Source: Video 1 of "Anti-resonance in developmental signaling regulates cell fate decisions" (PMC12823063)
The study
The authors built a clonal human HEK293T cell line in which the Wnt pathway is meant to be controlled by blue light, through the Wnt co-receptor LRP6 fused to the light-sensitive protein Cry2. They use it to study how cells process Wnt signals that vary in time.

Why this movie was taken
It is a baseline light-versus-dark test of the line. Four labelled panels in greyscale: top row without light (-Light), bottom row with light (+Light); left column β-catenin, tagged at its own gene with a red fluorescent protein (tdmRuby); right column TopFlash, an infrared fluorescent reporter of Wnt target gene transcription. Live spinning-disk confocal imaging, one image every 10 min. The caption gives 405 nm light as 100 ms pulses every 2 min for 24 h, then 8 h without light. The file has 144 frames and no printed clock, so it is unsure whether the 8 h dark period is included. No scale bar.

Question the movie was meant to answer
How do β-catenin and the TopFlash reporter behave over time, and from cell to cell, with and without light?

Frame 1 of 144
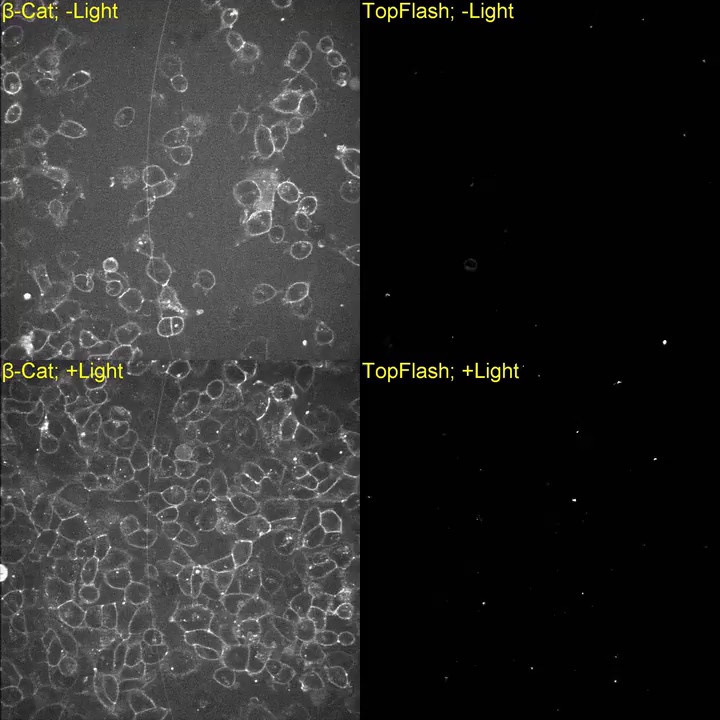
These HEK293T cells are in the Wnt-off state, holding most of their visible β-catenin at the cell surface. From other work, β-catenin has two pools: one bound to cadherins at cell-cell junctions, and a free pool that the destruction complex (Axin, APC, CK1, GSK3) phosphorylates and sends to the proteasome. Wnt normally clusters LRP6 with Frizzled, which inhibits that complex, so newly made β-catenin accumulates, enters the nucleus and drives TCF/LEF target genes. Here light should replace the ligand: excited Cry2 oligomerises and clusters the fused LRP6. TopFlash then reads out TCF-driven transcription, delayed by synthesis and maturation of its fluorescent protein.

In both conditions tdmRuby-β-catenin outlines the cells, strongest where neighbours touch, while most interiors and nuclei stay dim, as expected if the free pool is being degraded. TopFlash is essentially silent; its scattered bright specks are much smaller than cells and are probably debris, and one rounded cell in the dark field gives a faint ring. The two fields thus start alike in signalling, but the lit cells form a far denser sheet with more contacts, a difference to remember when comparing them. The test is whether light raises β-catenin and then TopFlash, and how evenly across a clonal population.

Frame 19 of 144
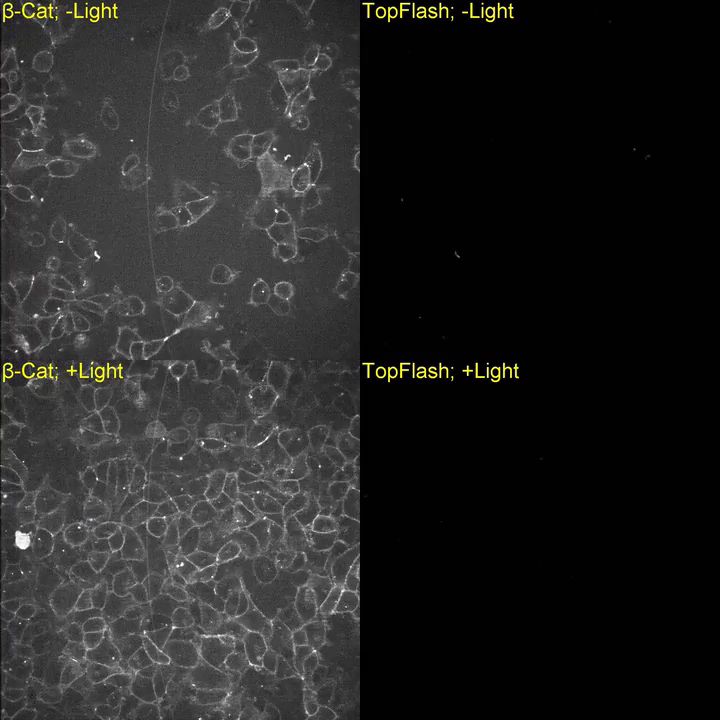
After about 3 h, the lit cells have not visibly switched on the Wnt response. Their β-catenin still lines cell contacts around dim interiors, with no clear filling of nuclei, and TopFlash stays silent in both conditions. In other work, ligand-treated HEK293T cells often raise free β-catenin within an hour or two, so the light-driven rise here is probably slow or still too small to see beside the bright cadherin-bound pool. A silent reporter is less surprising, since it needs transcription and then protein maturation.

What does change is adhesion and shape. The sparse dark cells, many rounded at first, spread, crawl and join into small groups, with β-catenin marking their new contacts. One dark cell keeps a diffusely filled interior throughout without TopFlash signal; the cause is unclear, but brightness alone does not prove active signalling. The TopFlash specks come and go between frames, supporting drifting debris, and the faint ring is lost early.

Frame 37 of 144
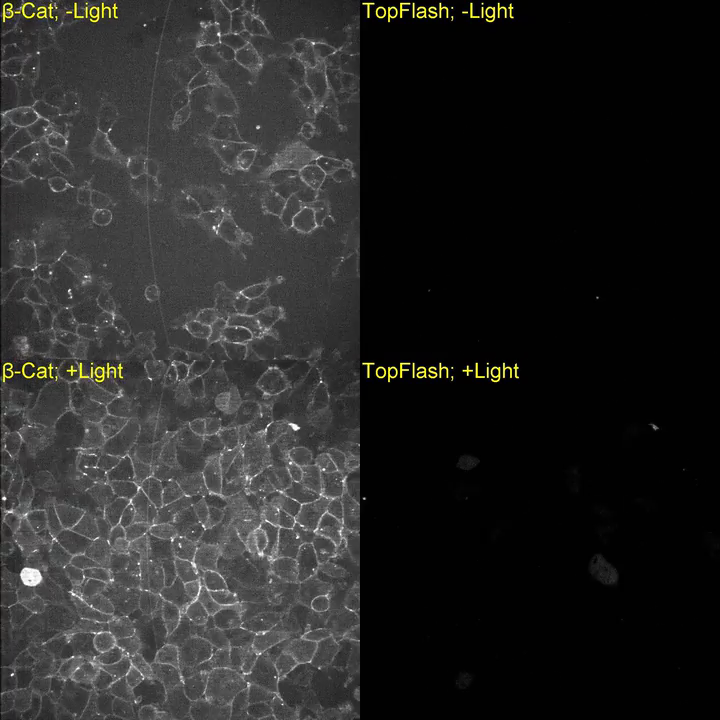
The lit population has begun transcribing Wnt targets, but only in a few cells. TopFlash is first faintly visible in one cell at about 4.5 h. By 6 h that cell is brighter, two others are clear and several more are barely detectable, while dark cells show only specks. These signals are cell-sized and build up in place, unlike the drifting debris.

Many lit cells now look slightly hazier inside. The typical interior starts to rise at about 4 to 5 h while the unlit field stays level, consistent with free β-catenin escaping degradation, though crowding and focus could contribute. Membrane β-catenin remains the dominant signal. Because the reporter must be made and mature, its promoter was probably active well before the glow appeared.

The clear early responders do not stand out for β-catenin; their interiors are if anything dimmer than the typical cell. Total β-catenin therefore predicts the reporter poorly here; clonal cells may differ in LRP6-Cry2 level, cell state or reporter expression. The very bright rounded body is no counterexample: it was already as bright at the start and wanders over the sheet, so it is probably a dying cell or debris. Dark cells keep gathering into islands, so these new contacts alone have not triggered TopFlash.

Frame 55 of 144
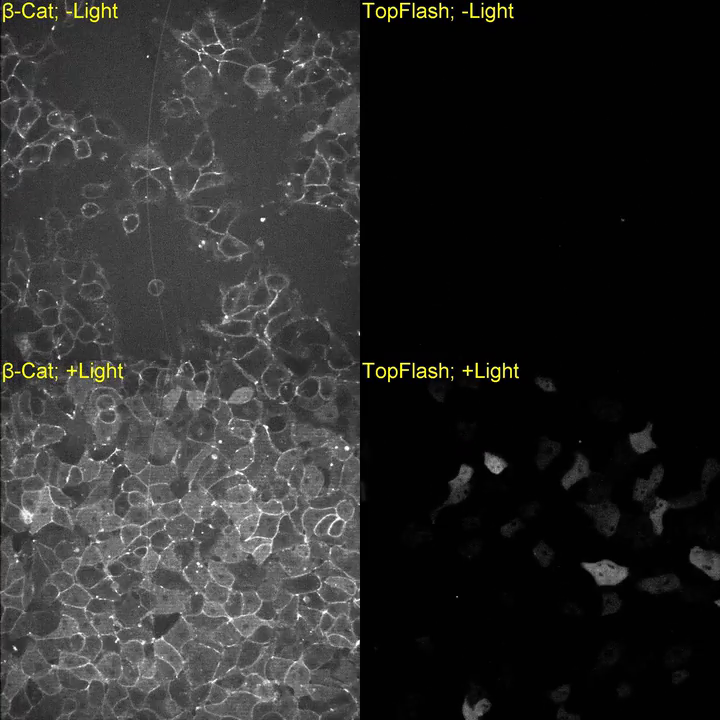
By 9 h, light has clearly shifted the β-catenin balance toward accumulation. Over these 3 h many lit cells fill with diffuse β-catenin, nuclear regions included, until their interiors approach the brightness of their junctions, while most dark-condition cells stay hollow. Clustered LRP6-Cry2 is probably holding back the destruction complex, so newly made β-catenin outlasts its usual rapid turnover. Crowding or focus alone now explains the haze poorly, because filled and dark cells sit side by side in the sheet.

TopFlash spreads from a few cells to a few dozen, gradually rather than in a synchronous switch. Early responders keep brightening as new ones appear, as expected if stable reporter protein accumulates. Yet many β-catenin-filled cells have little or no TopFlash, including a strikingly filled one near the sheet's edge. β-catenin rises more broadly than reporter output, so some heterogeneity probably arises downstream, in nuclear activity, reporter expression or timing. Unlit cells remain silent, including a diffusely filled one.

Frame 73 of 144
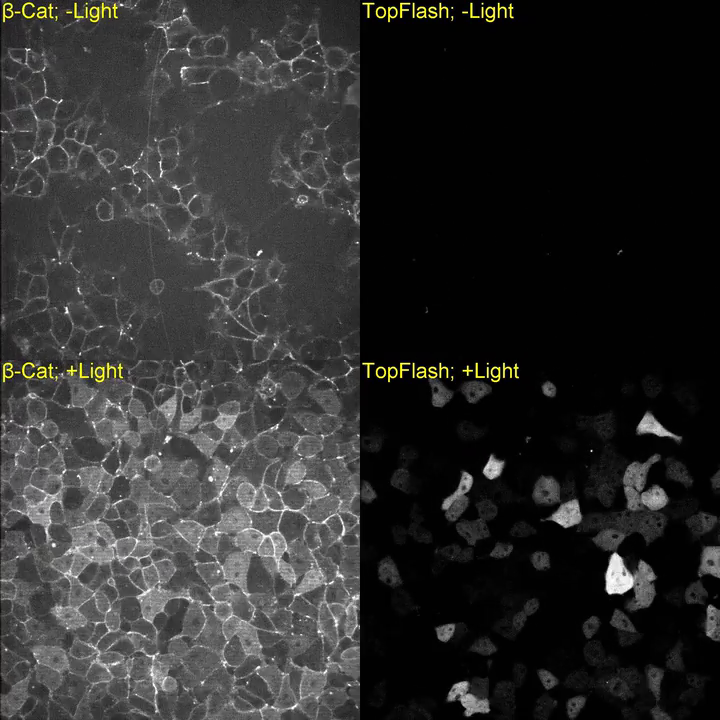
By 12 h, the lit cells are turning a raised β-catenin level into a growing stock of reporter. Their typical interior has stopped rising, but the most filled cells keep brightening: interiors brighter than any unlit cell's grow from about 1% to 6% of the field. The free pool may thus be balanced in most cells while a minority go on stabilising β-catenin, so the cells diverge.

TopFlash keeps climbing everywhere. Early responders mostly stay the brightest, while many faint cells appear and strengthen. A long-lived reporter would behave this way, adding up past transcription. It fills cytoplasm and nucleus, leaving small dark spots that are probably nucleoli. One reporter-positive cell rounds at about 9.5 h and becomes two daughters by 10.2 h, which keep their signal, so responding cells continue to cycle.

Reporter and β-catenin do not match. Most of the brightest TopFlash cells lie in the lower half for β-catenin, and the first responder has stayed hollow since about 7 h while its reporter rose about fivefold. Its tagged β-catenin may underreport the real level, for instance if some gene copies are untagged, or very little may suffice in that cell. Unlit cells keep rearranging junctions but stay mostly hollow and TopFlash-negative, showing little leak.

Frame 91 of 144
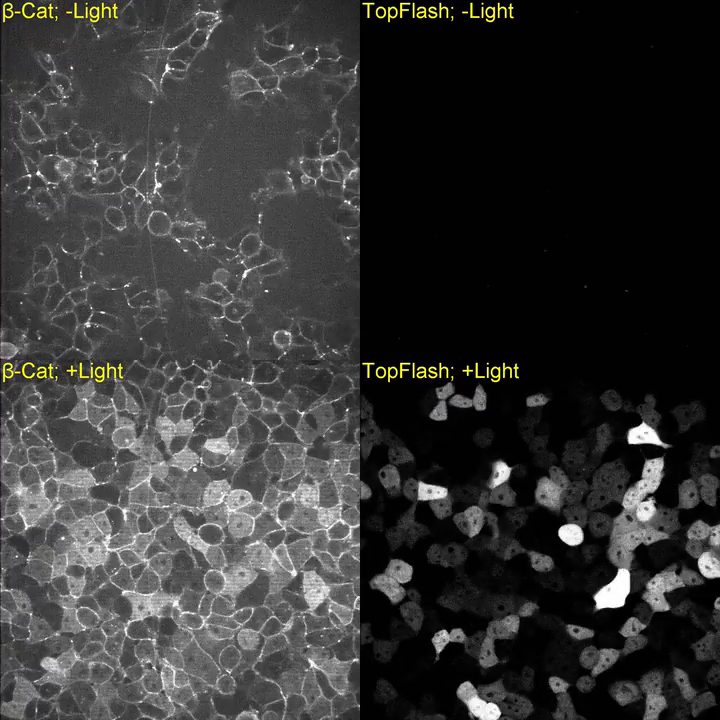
By 15 h the lit population is still transcribing Wnt targets while it proliferates, so cells inherit reporter as well as make it. Two neighbouring TopFlash-positive cells round up at about 14 h, each with a dark bar across the middle, probably the metaphase plate excluding the protein. They split at about 14.3 and 14.5 h into four smaller daughters about as bright as their parents. Division splits protein and volume together, so concentration barely falls, and sister cells can form patches of similar brightness without signalling to each other. Another bright cell has just rounded, probably entering mitosis.

β-catenin also keeps rising, mainly in cells that were already filled: interiors brighter than any unlit cell's double over these 3 h to about 14% of the field, while the typical cell rises only slightly. The free pool is therefore not yet balanced in the strongest accumulators.

TopFlash rises in early responders and more faint cells appear. The newly rounded bright cell overlies a hollow β-catenin outline and has been hollow since about 10 h, while its reporter roughly tripled. Memory of past signalling cannot explain that, because the reporter was still being made; low-level or untagged β-catenin, or an unusually sensitive reporter, could. Unlit cells still rearrange without TopFlash.

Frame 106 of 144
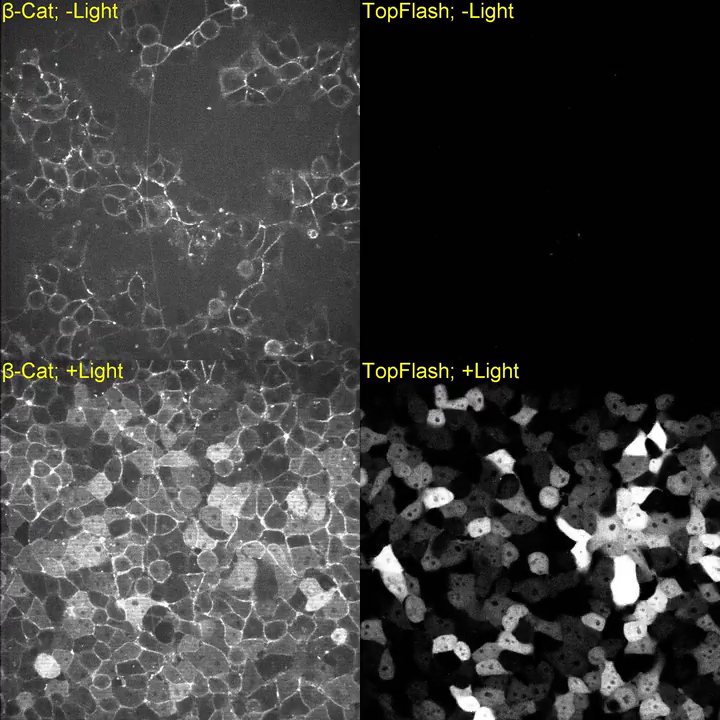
By 17.5 h, the lit cells are passing a still-growing TopFlash stock through division. The bright cell rounded at 15 h was indeed entering mitosis: it stays round for nearly an hour, splits at about 16 h, and its daughters spread and elongate. A second very bright cell rounds at about 16 h and divides by 17 h. All four daughters stay very bright, as inheritance of stable reporter predicts, although display saturation could hide modest differences.

Elsewhere, early responders and many fainter cells keep brightening, so synthesis still outpaces loss and dilution. β-catenin remains a mosaic of filled and hollow cells; the typical cell barely changes, while the very brightest interiors creep up. Its mismatch with TopFlash persists. The brightest reporter cell still overlies a hollow area, as it did throughout its climb, so its low tagged β-catenin is not simply a fallen level with remembered reporter. Conversely a strongly β-catenin-filled rounded cell, newly conspicuous since about 16 h, has little TopFlash; that suggests weak nuclear or reporter response, another cell state, or too little time to make reporter. Unlit cells regroup, still TopFlash-negative.

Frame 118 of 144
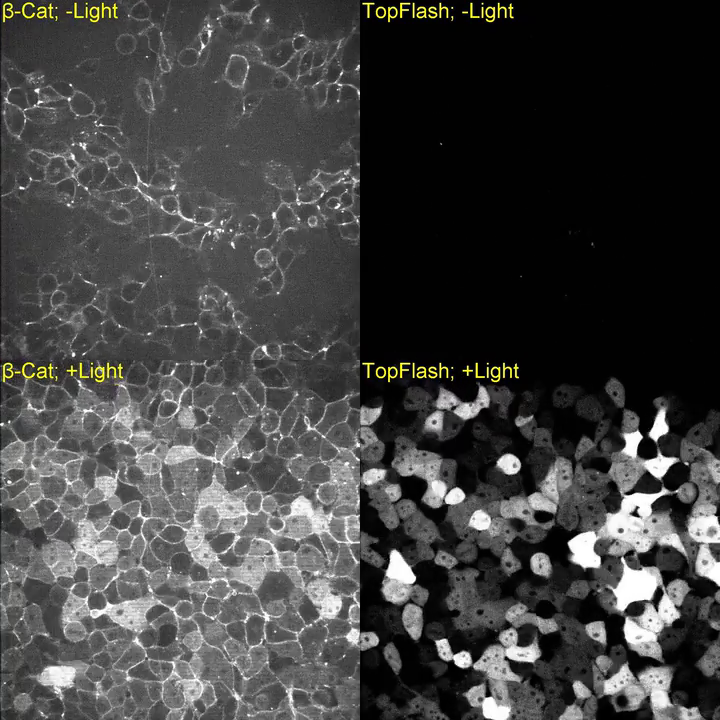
By 19.5 h, Wnt target transcription is reaching more of the lit population while the early responders keep their lead. Over these two hours, many near-silent cells become dimly TopFlash-positive, and some now form continuous dim patches; about two thirds of the cells are clearly positive. Late responders are probably only now accumulating enough mature reporter to be seen, so part of the heterogeneity is in timing or rate rather than an absolute inability to respond. Some cells remain dark.

β-catenin is still rising in the most filled cells, whose very bright interiors grow from about 15% to 20% of the field, while hollow cells persist beside them. This spread is slow: in ligand-treated HAP1 cells β-catenin levels off by about 4 h (PMC8341982). The brightest TopFlash cell still overlies a hollow area, and display saturation hides whether it is still making more.

Proliferation continues: one bright cell rounds at about 18.7 h, shows a dark bar that is probably its metaphase plate, and appears as two compact daughters by 19.5 h, while another has just rounded. The β-catenin-filled rounded cell broadens, perhaps dividing or spreading, yet stays TopFlash-low. Unlit cells regroup with mostly hollow interiors and no cell-sized TopFlash signal.

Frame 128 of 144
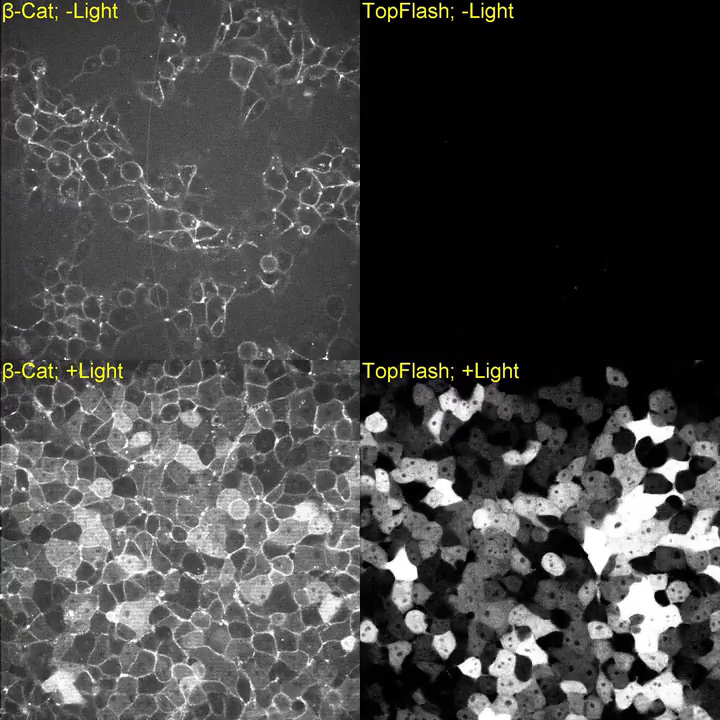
At about 21 h, the lit cells are still adding TopFlash faster than they lose or dilute it. Many mid-level cells brighten gradually, and around the early responders several more reach the display's ceiling, so neighbouring cells merge into one bright patch whose internal differences can no longer be read. Within and beside that patch, some cells stay almost black against bright neighbours, so reporter output is set largely cell by cell. At least one of these dark cells seems to overlie a hollow β-catenin outline, but so does the brightest responder, so a hollow interior alone does not explain a silent reporter.

The cell that had just rounded was indeed entering mitosis: a dark bar, probably the metaphase plate, crosses it at 19.7 to 20 h, two compact daughters appear by 20.2 h, and they then elongate while keeping similar TopFlash.

β-catenin has now stopped rising even in its most filled cells, leaving a filled-and-hollow mosaic with no general fall. Accumulation has probably come into balance with residual degradation, helped perhaps by feedback, while light input continues. The strongly filled, formerly rounded cell remains TopFlash-low. Unlit cells still rearrange, mostly hollow and TopFlash-negative.

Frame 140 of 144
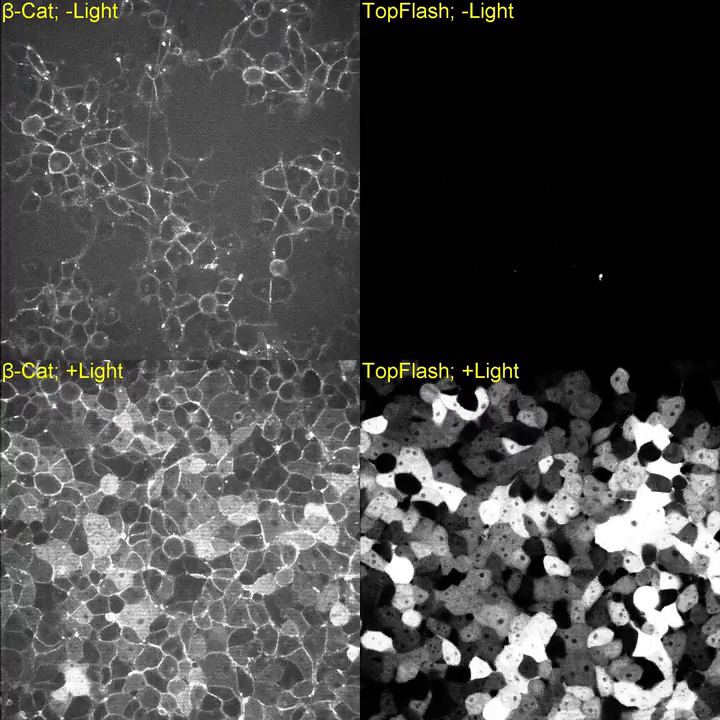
At about 23 h, the lit cells are still enlarging their TopFlash stock, and strong and weak reporter cells alike keep dividing. Mid-level cells brighten and more reach the display ceiling, yet near-black cells persist beside them, so this sister-derived population has not converged on one output. One cell in the brightest patch rounds at about 21.8 h, shows a dark central bar, probably its metaphase plate, by 22 h, and splits by 22.5 h. Another bright cell nearby divides at about 22.3 h, and a dimmer cell shows a bar at about 22.5 h. High reporter therefore does not mark cells that have left the cycle. One saturated cell rounds by about 22.2 h and remains round, perhaps in a slow mitosis.

β-catenin keeps its filled-and-hollow mosaic at a steady level, and one of its brightest patches still overlies low TopFlash. Because free β-catenin usually falls soon after Wnt input stops, its persistence suggests the light phase is continuing.

Unlit cells regroup with mostly hollow interiors, now packed tightly within their islands, so local crowding alone neither fills cells with β-catenin nor starts the reporter. A lasting TopFlash speck coincides with a β-catenin spot, so it is probably autofluorescent debris rather than pathway leak.

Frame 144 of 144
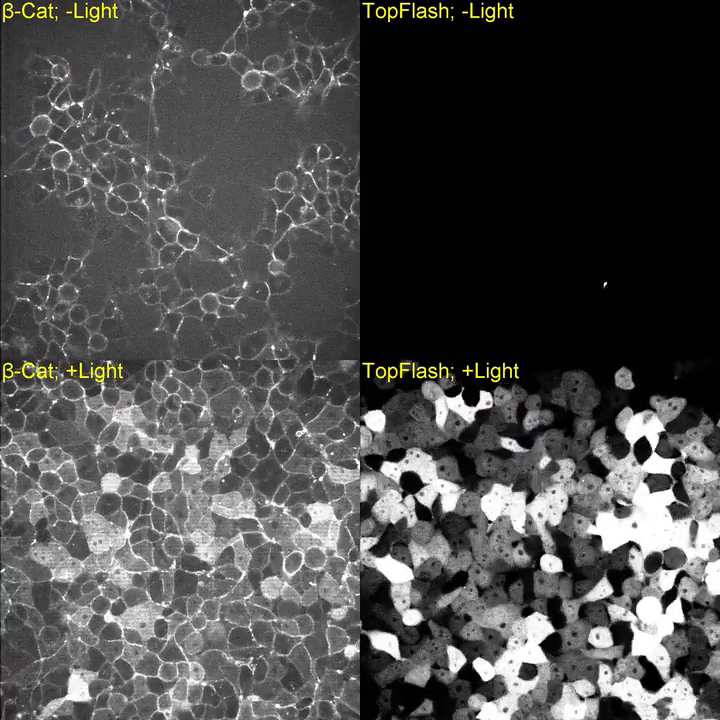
The lit cells end the movie, at about 23.8 h, with free β-catenin still raised and TopFlash still rising. Over the last 40 min β-catenin keeps its filled-and-hollow mosaic at a steady level, while average TopFlash gains a further 6% or so and more cells reach the display ceiling. Reporter synthesis therefore still exceeds loss and dilution. With no general β-catenin fall and a recording just short of 24 h, the file probably covers only the light phase, so it cannot show how the pathway switches off.

The saturated rounded cell is still round after more than 1.5 h, longer than the divisions seen earlier; it may be delayed in mitosis or rounded for another reason.

Unlit cells stay TopFlash-negative and, apart from a few hazy rounded ones, hollow, and their lone speck still moves with a β-catenin spot. Together, the movie supports light-dependent signalling with little dark leak. Across the population β-catenin rises first, reaching half its final gain at about 9 to 11 h, whereas TopFlash takes until about 18 h. In single cells the two barely predict each other. The unequal cell density remains a caveat, softened by the packed unlit islands that stay silent.

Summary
The destruction complex normally keeps free β-catenin low in these HEK293T cells, leaving the cadherin-bound pool at junctions. Light is designed to cluster LRP6-Cry2, inhibit that complex and let β-catenin drive TCF target genes. Both conditions started with hollow, TopFlash-negative cells. Lit cells showed no clear response at 3 h; interiors began to haze at about 4 to 5 h, and TopFlash first appeared in one cell at about 4.5 h and in a few by 6 h. By 9 h many lit cells, nuclear regions included, had filled with β-catenin, and a few dozen showed TopFlash. The typical cell's β-catenin then rose little, but the most filled fifth kept brightening until about 20 h, giving a mosaic of filled and hollow cells. TopFlash kept accumulating to the end and spread to about 80% of cells, as expected of a long-lived reporter. Reporter-positive cells divided from about 10 h on and passed their reporter to daughters. Unlit cells crawled into islands, stayed mostly hollow and never gained lasting, cell-sized TopFlash. The file ends at about 23.8 h without visible shutdown.

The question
The movie answers this partly. With light, β-catenin rises first: it reaches half its final gain at about 9 to 11 h and levels off by about 20 h, whereas TopFlash reaches half at about 18 h and is still climbing (frames 55, 91, 128 and 144). Ligand works faster elsewhere: Wnt3a raises total β-catenin by about 45% in 4 h in HEK293T cells (PMC4108056). Without light, β-catenin stays mainly junctional and TopFlash silent, even in packed islands, so visible leak is low. Cell-to-cell variation is large in both signals, and grows for β-catenin. At a given moment a cell's β-catenin says almost nothing about its TopFlash up to 12 h and very little later (rank correlation 0 to 0.2). The order within single cells is unresolved, because early TopFlash cells appeared without obvious β-catenin filling. Unequal density, display saturation, one field per condition and no light control lacking LRP6-Cry2 limit the conclusion, and recovery in darkness is not shown.

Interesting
1. Free β-catenin becomes more uneven. Many cells are moderately filled at 9 h, but by 24 h a very bright minority stands among many hollow ones; relative variation between cells rises from about 17% to 29%. The bright cells gained while the typical cell levelled off. Uneven negative feedback (Axin2, RNF43/ZNRF3) or uneven LRP6-Cry2 could cause this. I am confident of the widening, not its cause. Tracking single cells at matched density, with AXIN2 knockout and an LRP6-Cry2 stain, would test it.

2. The mismatch runs both ways. One of the brightest β-catenin patches stays TopFlash-low, which could mean weak TCF activity or a silenced reporter. Conversely the first responder stays hollow from about 7 to 20 h while its reporter climbs to the display ceiling, so reporter memory cannot explain it. Its β-catenin may be partly untagged, or its reporter unusually sensitive. Staining total β-catenin and endogenous AXIN2 RNA in both classes, with a constitutive reporter, would separate these.

3. Daughters inherit similar TopFlash, so bright patches may be families rather than signalling neighbourhoods. Inheritance is clear in several divisions; its share of the patchiness is a guess. Lineage tracking with a destabilised reporter would show whether sisters also share current transcription.

